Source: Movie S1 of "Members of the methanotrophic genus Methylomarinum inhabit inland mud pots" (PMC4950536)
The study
The authors enrich and isolate methane-oxidising bacteria from mud pots in the Davis-Schrimpf seep field near the Salton Sea, California, and describe the growth, appearance and relatives of one isolate, strain SSMP-1 (family Methylococcaceae), and its abundance in the field.

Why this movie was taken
It is part of the basic description of the isolate. Log-phase cells grown in liquid mineral medium under methane were drawn through an 18-gauge needle; a drop of about 25 µl was placed gently on a slide under a coverslip and viewed by phase contrast (Olympus BX51, oil immersion, 1,000×). There is no stain or fluorescent marker, and no treatment or comparison strain. Single panel with black side borders. The caption calls it a video loop, so the same sequence probably repeats (about 389 distinct frames of 1,554). Frame interval not stated; no clock. Printed scale bar 60 µm, which seems large for bacteria at this magnification and may be unreliable.

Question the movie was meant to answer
Are cells of this isolate motile in liquid, and if they move, in what manner?

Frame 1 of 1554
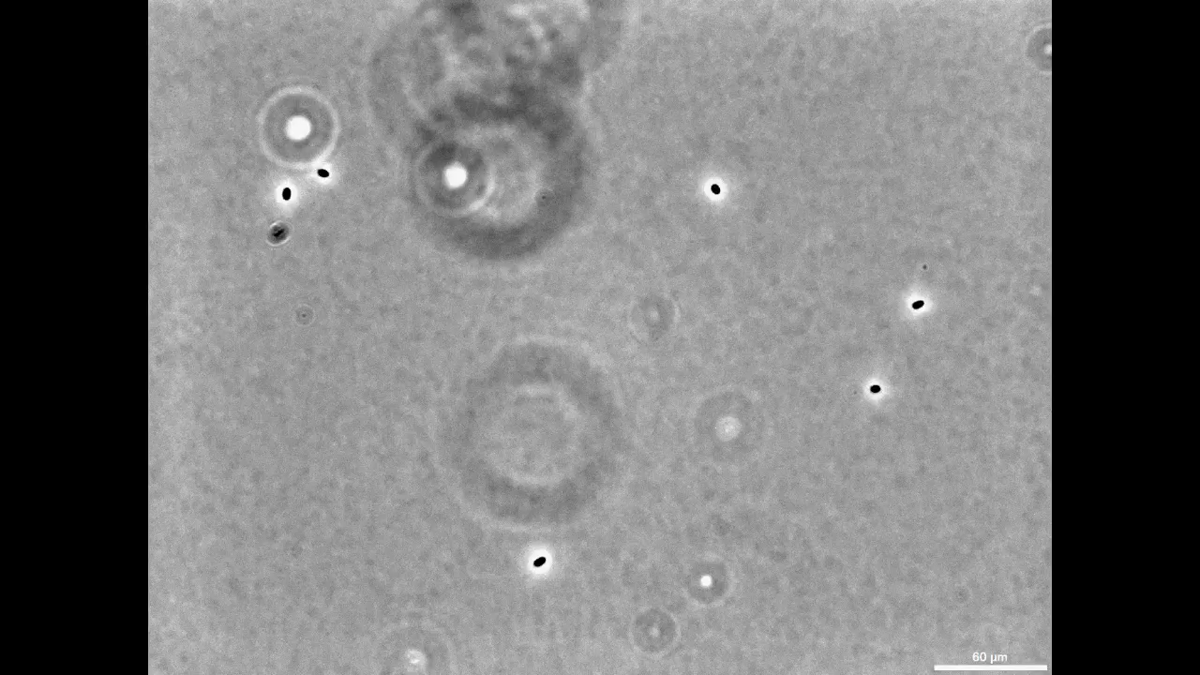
These are free-living cells of strain SSMP-1, a bacterium of the family Methylococcaceae that uses methane as its carbon and energy source. In relatives, methane monooxygenase in stacked internal membranes oxidises methane to methanol, and part of the formaldehyde made next is built into biomass. Respiration also sustains an ion gradient across the inner membrane, which could drive flagellar motors if this strain has them. Swimming would let such cells track overlapping methane and oxygen supplies in a mud pot, though that role is a guess here.

The drop tests whether cells propel themselves. Swimmers should follow independent, directed paths, with runs, turns or stops; Brownian motion would only jiggle cells, and flow would carry neighbours together.

At this moment six sharply focused cells are short, plump, phase-dark ovals, consistent with dense, intact cytoplasm. They lie singly and point in different directions, so the culture here is dispersed, without chains or clumps; two sit close together but remain separate. Several bright-centred, ringed spots are probably cells at other depths, whereas the large blurred rings are probably not cells. Flagella would be too thin to see. By the printed bar the cells would be roughly 6–7 µm long, large for this family, so absolute sizes and speeds are doubtful. One frame cannot establish motility.

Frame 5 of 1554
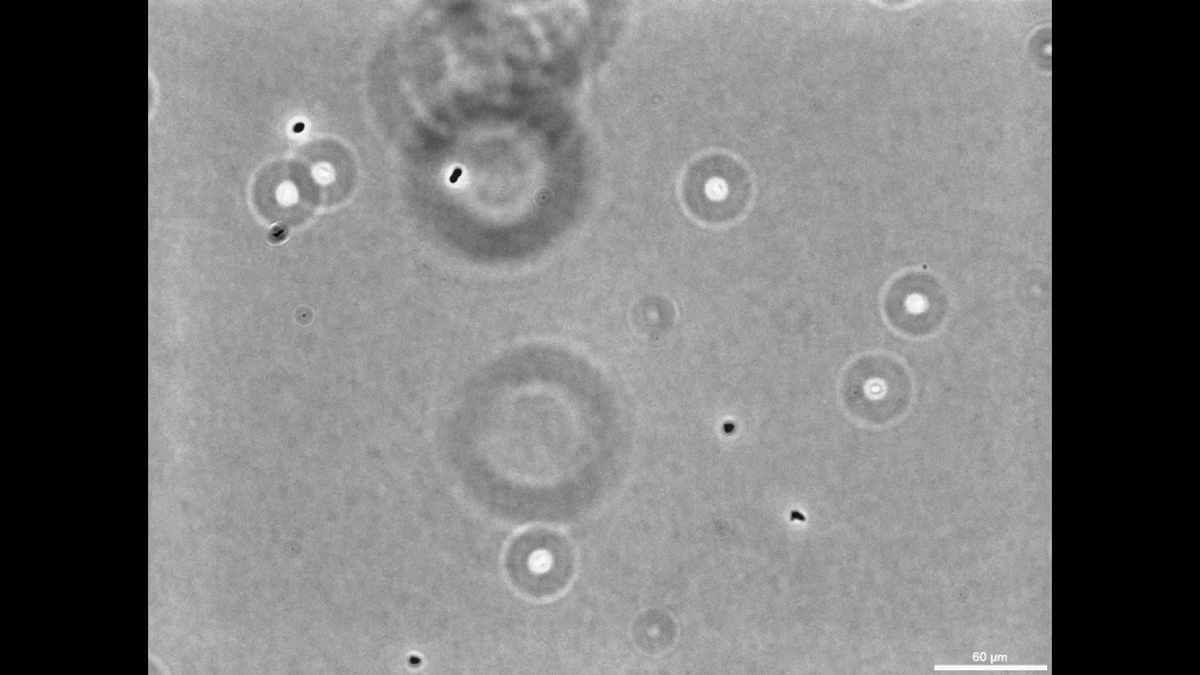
The cells change little here: most hold their places, and the microscope's focus has moved to another layer of the drop. All six sharp cells became bright, ringed spots at once without shifting sideways, while four ringed spots resolved into dark cells or nearly so, confirming them as cells at another depth. Such stillness suggests that these cells are resting, possibly held near a glass surface, though a few frames cannot exclude slow or intermittent swimming.

One cell over the large blurred disc now shows two lobes joined at a waist, consistent with late division by binary fission, as expected in log phase; the split itself is not seen. One candidate mover appears: the ringed spot low in the field is gone, and an irregular dark cell lies some distance away, where none was visible. It may have swum there, or be a different cell entering focus. The faint rings unaffected by refocusing are probably not cells.

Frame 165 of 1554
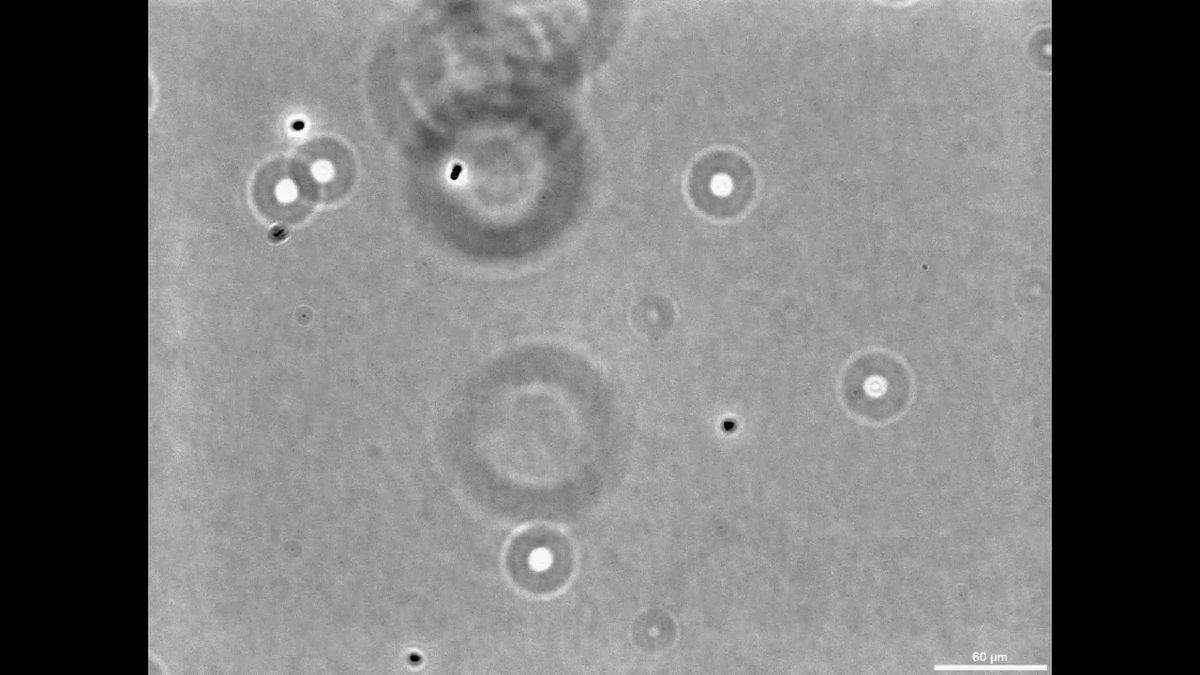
Two cells in this group swim, and each can be followed from picture to picture while their neighbours stay put. The irregular dark cell leaves first: it moves about two to eight cell lengths between pictures, turns sharply several times, passes in and out of focus and runs off over the top. The upper ringed cell at the right slides about one cell length sideways, then darts back and forth across the upper right, at one point sharply focused and dark. Both are on the move together for a time. The ringed cell slips out of view near the top; a cell that reappears there, probably the same one, settles beside a stationary ringed cell for several pictures, then swims off and is gone by now.

Two independent, turning paths are not what steady flow would produce, and Brownian motion is too weak. Rotating flagella are the probable engine, since related methane oxidisers mostly carry a single polar flagellum (PMC6315193) and surface-bound gliding or twitching would not explain excursions through depth. The non-swimmers fall into two focal layers, so they are probably stuck to or resting near the two glass surfaces. The two-lobed cell turns slightly but has not separated.

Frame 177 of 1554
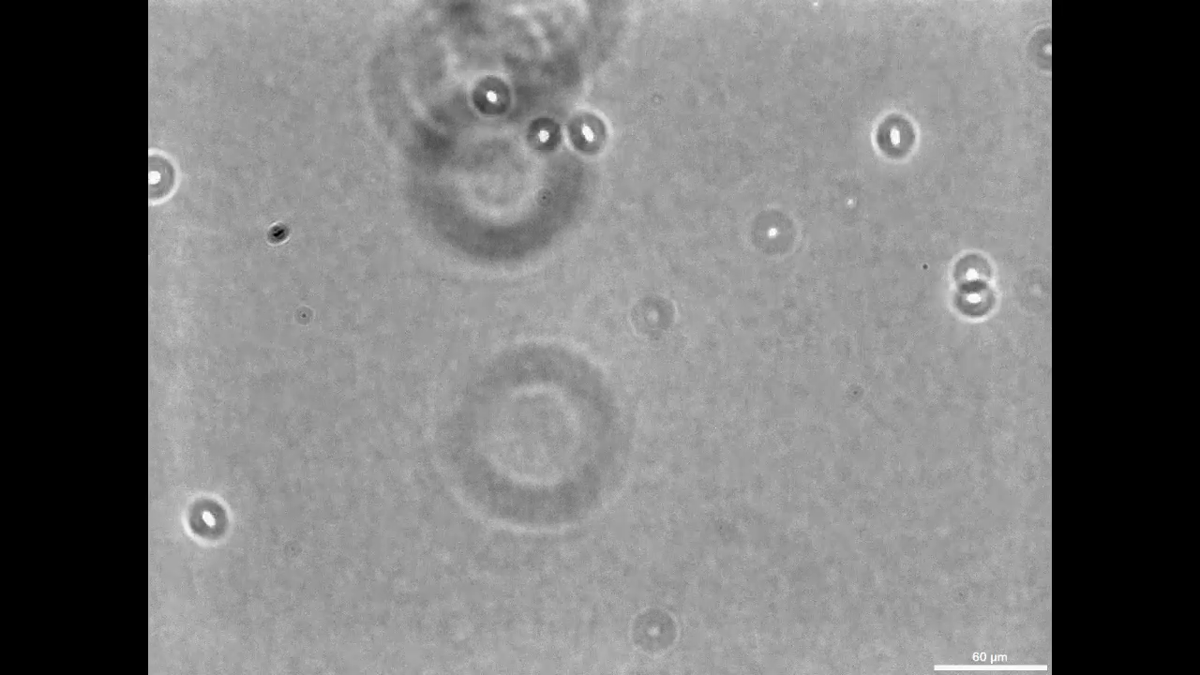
The cells did not disperse in this interval; a different group has come into view. The earlier cells first shifted together by about half a cell length, in both focal layers, so the slide probably moved. All were then replaced at once, which no swimming would do, so this is a stage move or a cut. The two-lobed cell left view undivided. The striped oval beside the ringed pair stayed fixed through the swap, like the large blurred discs, so it is probably dirt in the optics, not a resting cell.

The new cells are again ovals, mostly single and slightly out of focus. The middle cell of three turned and moved about half a cell length away from its neighbour while the other two held still. That argues against a shared drift, although cells held on glass would not reveal flow, and fits flagellar swimming or a wriggle of a tethered cell; so brief a step could also be Brownian. Two cells lie almost touching, perhaps recent daughters or chance neighbours.

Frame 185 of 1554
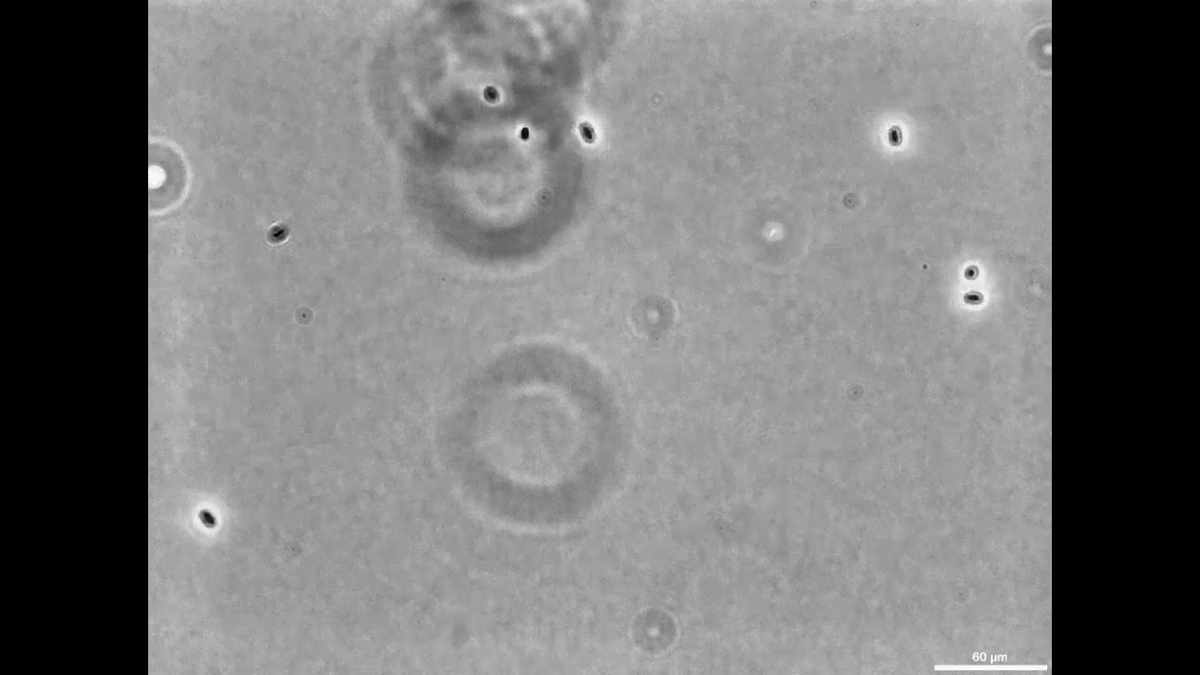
One cell is moving on its own while its neighbours stay put, which strengthens the case for self-propulsion. The middle cell of the three moved about one and a half cell lengths between two successive pictures, farther from the neighbour it had already been leaving and toward the other. Those neighbours came into focus with it without sliding, so refocusing does not explain the step; flow is less likely, though neighbours held on glass would not show it. A second move in the same sense makes Brownian jiggle or a short tether less likely; flagella-driven swimming is probable, but the flagella are not visible.

The remaining cells sharpen in place as dense ovals in one layer, consistent with cells resting or stuck near a glass surface. The close pair now shows a clear gap: one cell is nearly round, probably tilted or seen end-on, while its partner lies flat. My earlier "almost touching" came from overlapping defocus rings, so recent division has less support.

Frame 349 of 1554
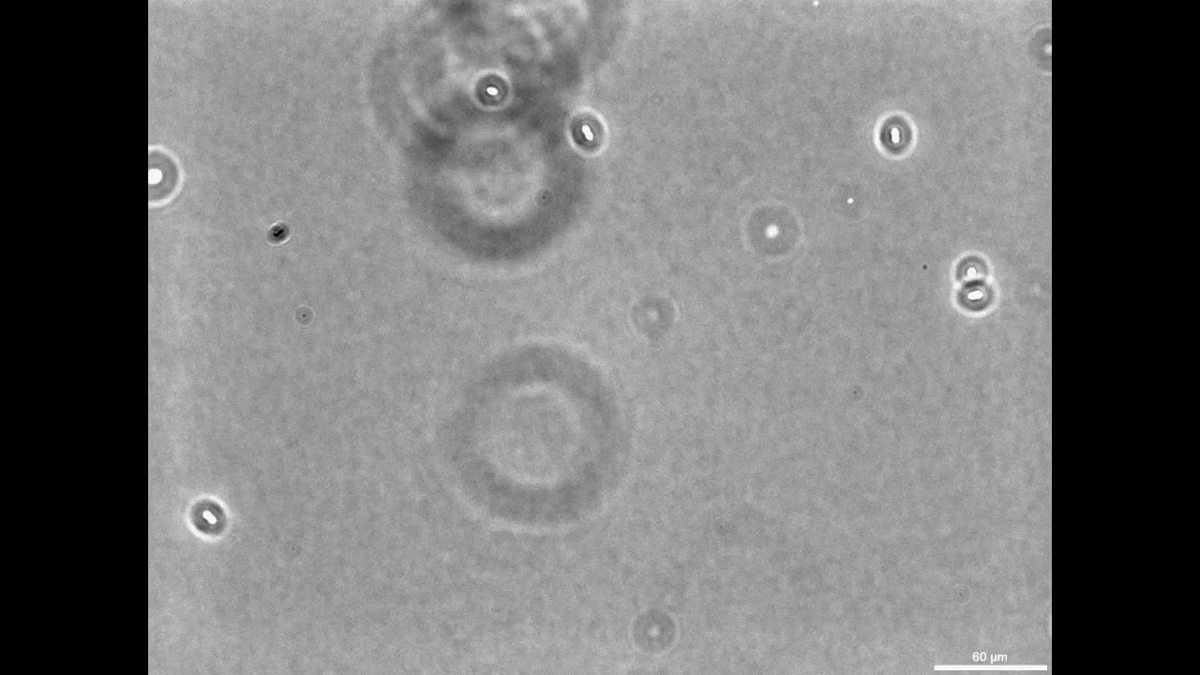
One cell of this group is swimming freely: the middle cell of the three darts about nine cell lengths in one step, and from then on every picture contains just one moving cell, so its path can be followed with fair confidence. It loops on the left side of the field, crosses to the lower blurred disc, lingers at the disc's edge in short steps for about ten pictures, then runs toward the upper right and off over the top. A typical step is about six cell lengths and the longest about seventeen, and more than half of its changes of heading exceed a right angle. Steady flow would not turn back like this, and Brownian motion is far too weak. The cell alternates between a sharp dark body and a ringed, defocused one, so it also swims through depth; streaked and curved images show it moving during the exposure. Flagella remain the probable engine.

The lower cell of the close pair tilts slowly by about ten degrees, swings abruptly by about sixty, then partly returns, while its partner keeps its angle. That suggests a loose attachment that briefly gave way or was kicked by a weak motor. The resting cells finally turn bright and ringed together, which is refocusing. They hold position throughout, probably stuck to glass, and their immobility does not show that they lack flagella.

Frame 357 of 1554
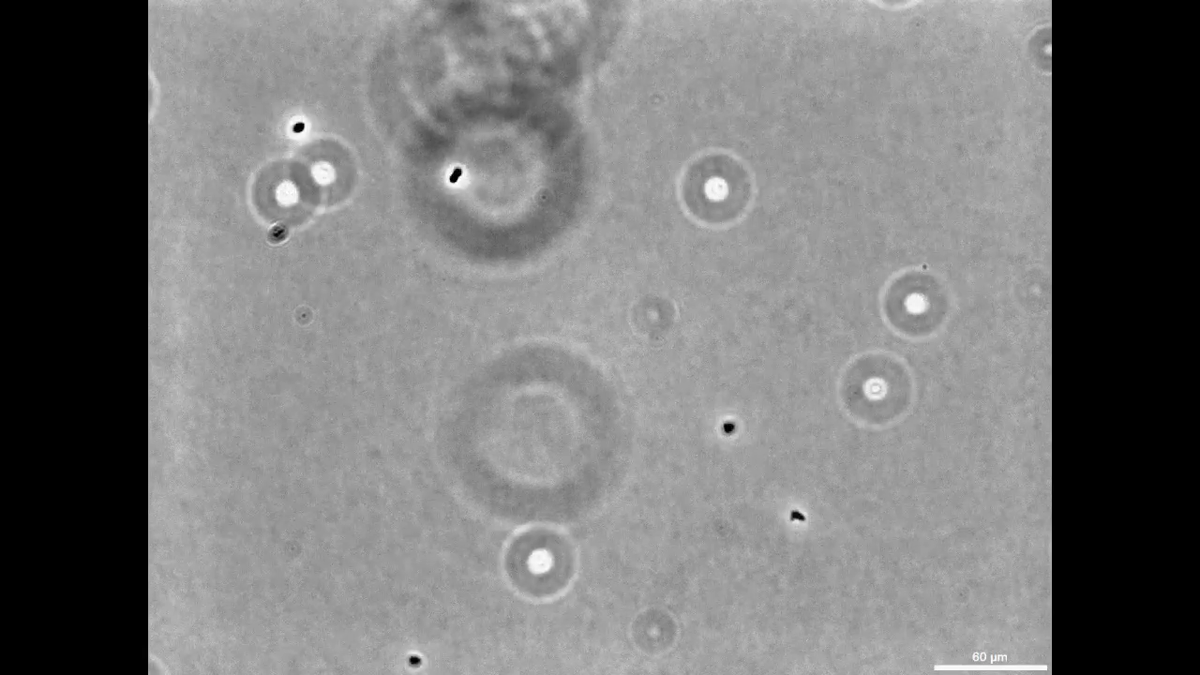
The cells have not rearranged: the close pair and its neighbours were replaced all at once by what looks like the first group. It again has six bright, ringed cells, four dark ovals including the two-lobed one, and the irregular dark cell. That cell swam off over the top in the first sequence, so its presence here points to the footage restarting rather than the stage returning. Any repeated departures should not be counted as new swimmers, and the unsplit two-lobed cell adds no evidence about division.

So far only one picture of this group has been shown, held over several frames. The stillness of the cells therefore says nothing about attachment, and the irregular cell, my candidate swimmer, cannot be called paused. Its bent outline may be a tilt or a smear from movement; in the first sequence it was about eight cell lengths away by the next picture, so it was probably already swimming. The ringed and dark cells still occupy two layers, consistent with resting near opposite glass surfaces.

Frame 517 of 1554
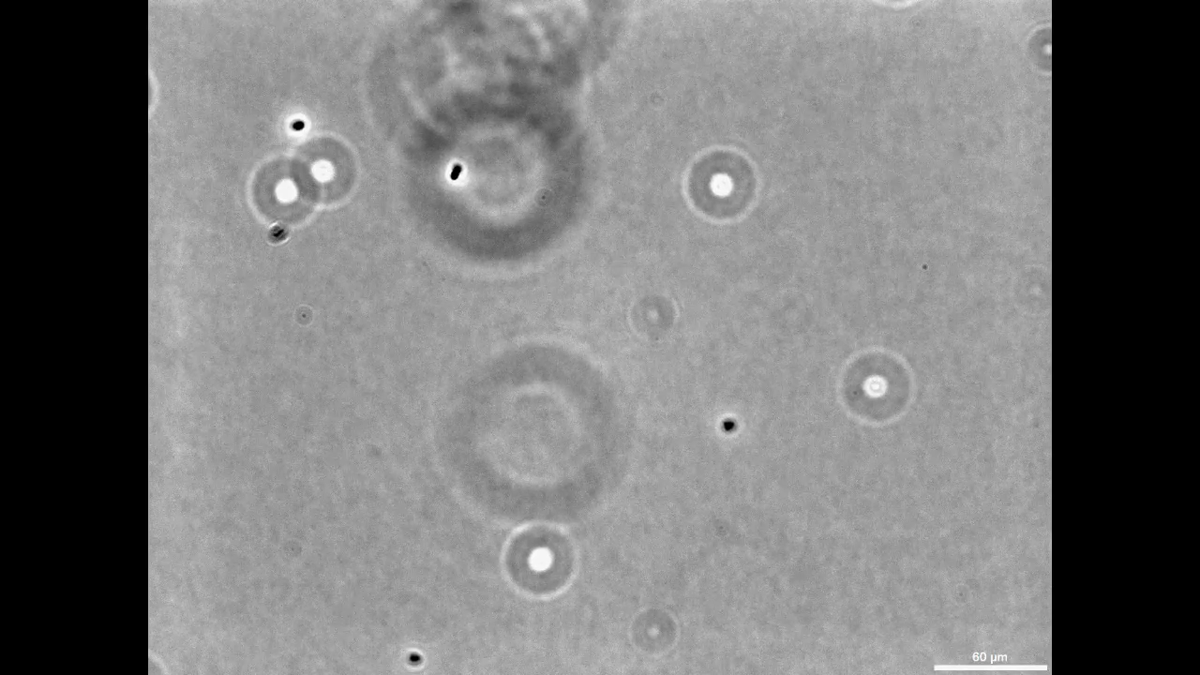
Two cells swim at once in this stretch, along the same paths as in the first sequence, so this is replay and adds no new swimmers. The irregular cell moves off toward the centre in the first new picture, changing depth as it goes, then heads upward past the stationary ringed cell and out over the top. While it does so, the upper ringed cell at the right slips about one cell length sideways and starts its own run, flashing into focus as a dark body and then a dark streak. The two distorted cells seen together near the top are these same two, since each can be followed there picture by picture.

After the irregular cell has gone, the other roams near the upper right and drops out of view for a few pictures. A cell that is probably the same one returns and sits beside the stationary ringed cell with a ring of similar size, then leaves. Swimmers therefore reach the resting cells' depth without staying stuck. The ringed neighbour creeps by about four tenths of a cell length, always the same way and beginning before the visit, so slow drift or a yielding attachment fits better than Brownian wandering. The rapid, turning runs of the swimmers fit flagellar swimming.

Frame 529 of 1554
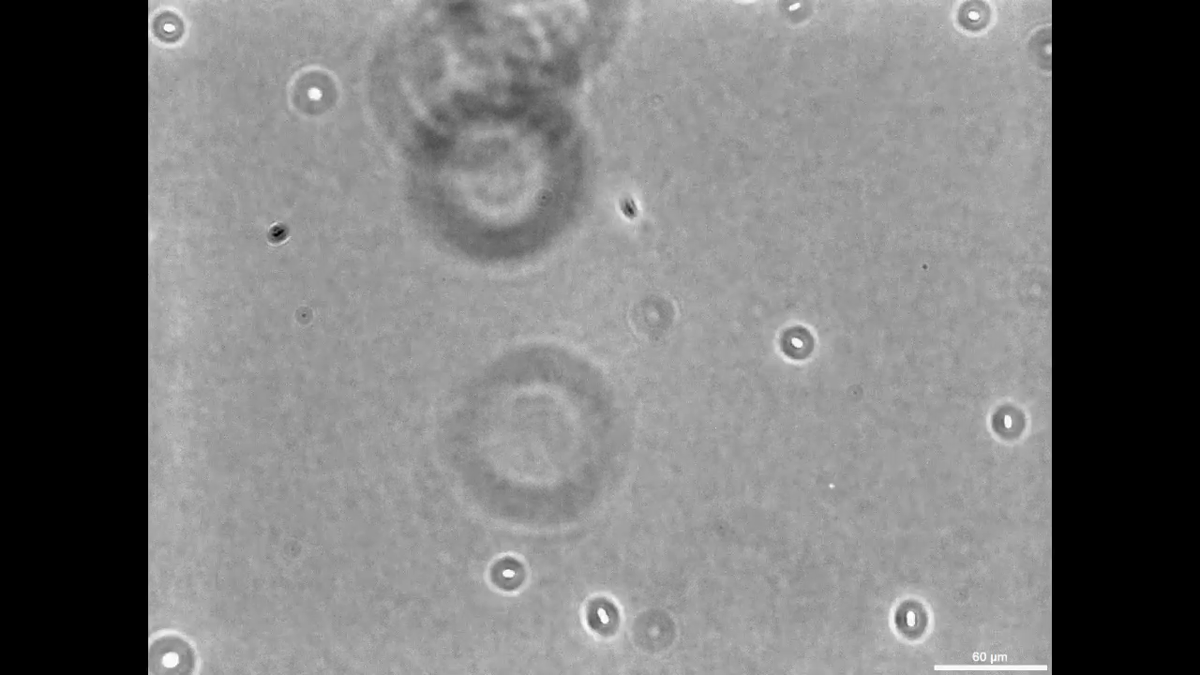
One cell is swimming through a newly shown group. It moves about four cell lengths between the first two pictures of the group, a larger directed step than the middle cell's early ones. Over the same step it turns slightly and changes from a crisp dark oval to a streaked, fainter one, so it is probably moving during the exposure or leaving focus. The other cells, nearly all bright and ringed at different depths from the swimmer, hold position and angle, probably resting on or near glass.

The first group again slid together before vanishing at once, a stage move and a cut. This group lacks the earlier close pair, so it is probably another field and the swimmer new evidence.

Motionless neighbours alone would not exclude flow, because cells stuck to glass would not reveal it. Self-propulsion, probably flagellar, fits better, because the swimmers in the earlier groups turned back repeatedly on independent paths.

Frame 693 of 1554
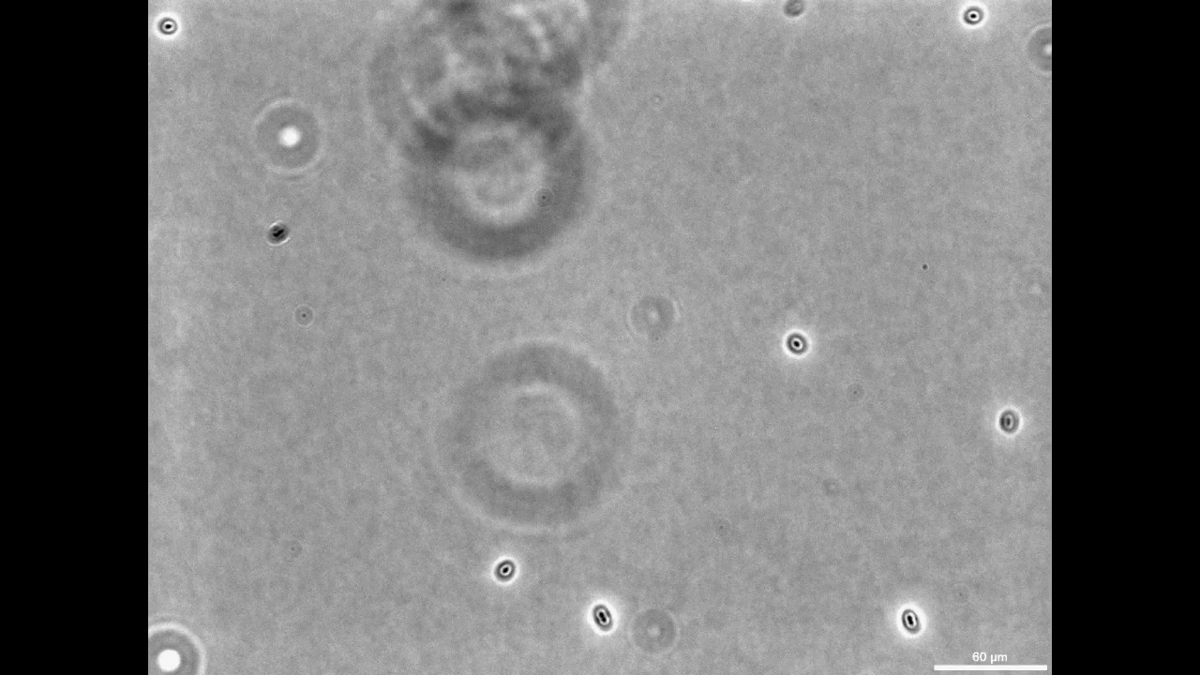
One cell is swimming through this group and can be followed almost throughout. From its starting place it takes short steps, then runs of nine to fourteen cell lengths per picture across the field and back over the lower blurred disc. It slows to steps of one to four cell lengths beside the disc, climbs back beside its starting place, passes out of focus there and darts toward the top. The field is then empty of swimmers for about three pictures before a cell enters at the lower left, crosses the disc's edge as dark streaks and leaves at the left edge. The same cell could have covered that gap at the speed it had already shown, but a second swimmer is possible. No more than one is visible at a time. Doubling back argues against steady flow, and flagellar swimming with turns remains the best reading.

One resting-looking cell is not stationary: the ringed cell at the upper left creeps toward the lower left by about three and a half cell lengths in all. It wavers but keeps the same general course, so it is probably unattached and carried by weak flow, far more slowly than the swimmer. Most others hold position while one or two tilt slightly, as loosely held cells would; their darkening together is refocusing.

